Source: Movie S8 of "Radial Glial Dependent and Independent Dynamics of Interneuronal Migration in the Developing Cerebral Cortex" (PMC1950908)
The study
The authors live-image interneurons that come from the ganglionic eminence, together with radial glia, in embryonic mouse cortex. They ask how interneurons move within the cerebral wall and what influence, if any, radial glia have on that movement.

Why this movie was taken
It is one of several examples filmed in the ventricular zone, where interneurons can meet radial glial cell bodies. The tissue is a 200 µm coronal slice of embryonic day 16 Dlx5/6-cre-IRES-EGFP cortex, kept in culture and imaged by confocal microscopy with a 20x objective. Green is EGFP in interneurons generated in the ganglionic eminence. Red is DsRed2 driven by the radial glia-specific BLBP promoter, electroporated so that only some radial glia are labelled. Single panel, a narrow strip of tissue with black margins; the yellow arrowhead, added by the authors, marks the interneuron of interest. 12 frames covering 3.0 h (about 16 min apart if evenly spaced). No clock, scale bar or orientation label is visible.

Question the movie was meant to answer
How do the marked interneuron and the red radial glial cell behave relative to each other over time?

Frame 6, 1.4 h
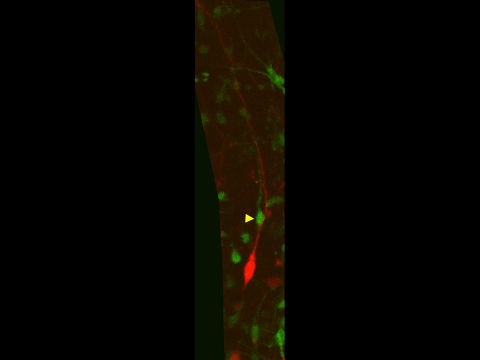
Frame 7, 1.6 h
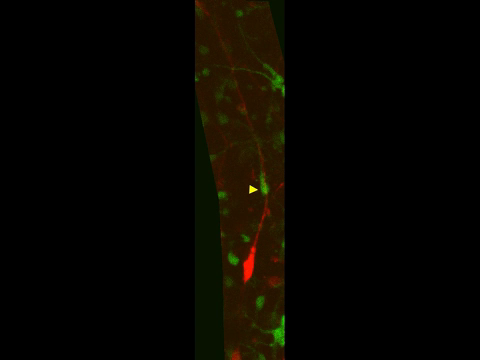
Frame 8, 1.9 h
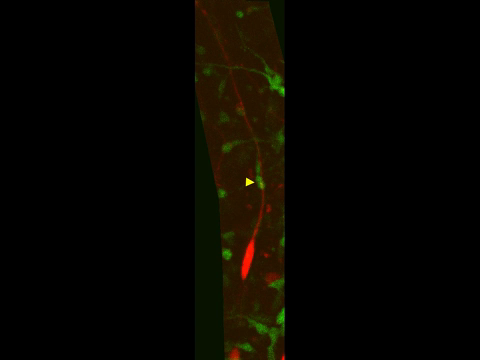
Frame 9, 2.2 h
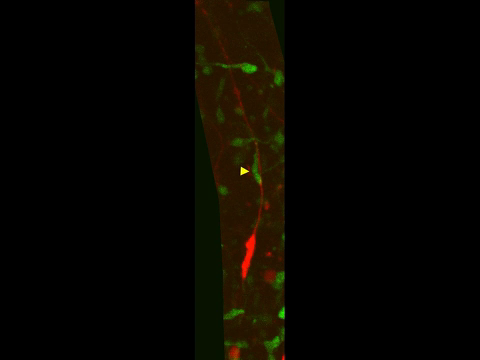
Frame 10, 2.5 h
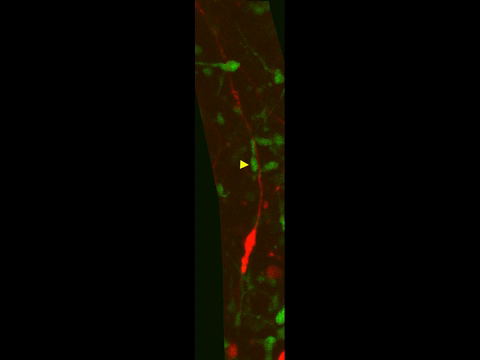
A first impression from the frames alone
The glial soma moves in two stages: bulk shifts fibreward first, then the rear end follows. Frames: a bulge appears at the fibre base (1.4-1.6 h) and merges into an elongated spindle (1.9 h), and the bulk then lies fibreward (2.2 h). Up to 2.2 h the ventricular tip moves about as much as nearby DsRed2 landmarks. From 2.2 to 3.0 h it advances visibly more than the neighbouring round DsRed2 cell and small debris. Inference: the cell first sends content into its process and then draws up its rear, like a slow version of interneuron nucleokinesis. Established: radial glial nuclei migrate basally in interphase. A bulge ahead of the soma followed by late rear withdrawal is more specific than the earlier description of a gradual shift. Nuclear position is not labelled.

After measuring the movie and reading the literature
Glial cell body climbs before its tail
In one filmed slice of embryonic mouse cortex, the thick body of a radial glial cell shifts up its fibre faster than its lower end, which moves with it later without catching up during the film; one of two other cells that could be measured shows a clearer version of this.

Radial glia, the stem cells of embryonic cortex, shift their cell bodies along a fibre that spans the tissue. The first reader saw the marked cell move in two stages, bulk first and rear second.

What counts against it comes first. The nucleus, centrosome and cell cycle are unlabelled, so the mechanism cannot be tested here. In raw pixels the rear never pauses: it moves 6 px, then 8 px. The pause appears only after subtracting landmark motion, and one landmark, spot E, removes it (5.8 then 9.7 px). Another cell, in Movie S11, moves compactly, its rear travelling 31 px against 19 px for its front with little background drift.

What survives, in 1 of 1 cell in this movie, is that the bulk gets ahead of the rear. The distance between rear and widest point doubles from 16 px at 1.4 h to 33.5 px at 2.2 h and stays there, whatever landmark is used. With most landmark choices the rear is nearly still until 2.2 h and then moves 6-9 px. Three details need changing: separation had begun before 1.4 h; the tail does not shorten by 3.0 h; and a faint process continues below the thick body, so no withdrawal from the ventricle is shown. Swellings at 0.3 and 0.8 h were not followed by lasting elongation.

Movie S10 gives the one repeat in four movies opened. A daughter cell carries a swelling ahead of its body for several frames; the bulk then jumps 26 px into it within one frame, while the rear moves 13 px, and the rear is drawn up another 12 px over the next two frames with the bulk still. Its fate is unknown. Movies S9 and S12 gave no measurable case. In all, 2 of 3 measured cells show bulk before rear, only one completing it.

The simplest explanation is ordinary fibreward soma movement, with the bulk squeezing into a narrow process and leaving a tail. That is inference. A distinct interneuron-like mechanism remains possible for some cells but is not a rule.

The source legend already says that this soma 'also moves up slightly'; the order of events is absent from the passages read and from Figures 1, 2, 3 and 8. The nearest paper opened, PMC4309187, reviews basal movement of these cell bodies. What is left is a shape detail in one cell with one partial counterpart. Imaging several cells with a nuclear marker at shorter intervals would decide.

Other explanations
1. A distinct two-step, interneuron-like nucleokinesis (swelling first, bulk enters, rear then drawn up). For: S8 order; S10 daughter shows all three steps. Against: S11 moves without it; in S8 the rear never catches up and swellings occur at frames 2 and 4 without lasting elongation; no nuclear label; the S10 cell may be a newborn neuron or other progenitor. Probability 0.18.
2. Cytoplasm changes shape while the nucleus stays in the rear. Against: the rear narrows to 4-6 px while the 10-12 px bulk is fibreward. Probability 0.04.
3. Two overlapping red cells. For: constriction, area rise from 245 to 329 px. Against: continuous shape change from one body. Probability 0.05.
4. Drift, focus or saturation. Cannot make the landmark-independent separation of rear and bulk by drift; order similar at thresholds 90 and 150, tail breaks up at 200 in the last frame. It could produce the apparent full halt of the rear. Probability for the whole effect 0.03.
5. Caused by the passing interneuron: untestable in one cell; not given a separate probability because it could act with any of the above.

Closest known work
Nearest opened: PMC4309187 (passages), review of basal nuclear/soma movement of VZ progenitors in G1, with the fibre-inheriting daughter moving faster. Same kind of movement; front-versus-rear order not in the passages read. That order in 1 cell (plus 1 daughter in S10) is what is left as new.
PMC5931692 (passages): mouse VZ basal soma movement helped by tissue elasticity; no such order in passages read.
PMC2791877 (passages): zebrafish retina, labelled nuclei move irregularly rather than smoothly; different tissue.
PMC7892903 (passages): mitotic somal translocation of outer radial glia; differs, no division in S8.
PMC3711042 (passages): interkinetic movement and centrosomes; no bulge sequence in passages read.
PMC1950908 (source, passages): net movement in this cell; also states that interneurons translocate into pre-somal swellings, the pattern being compared.
Searches returned no abstract with this sequence; several central papers on basal movement were not returned, so absence is weak evidence.

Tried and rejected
Rigid whole-frame registration was not used because landmarks move differently. Template tracking of a small spot jumped to the soma and the first width scan picked up the arrowhead; both discarded. Area rise not read as growth. S10's right-hand red object may be two cells, so not counted. My first report treated the S10 daughter as too confounded by green debris; the red channel alone shows it clearly, so I changed that. My first report called the rear's pause robust; the raw track and spot E do not show it, so I narrowed that too. S11 frames 7-34 were not used for a strong claim: the front goes up and comes back as threshold runs merge.

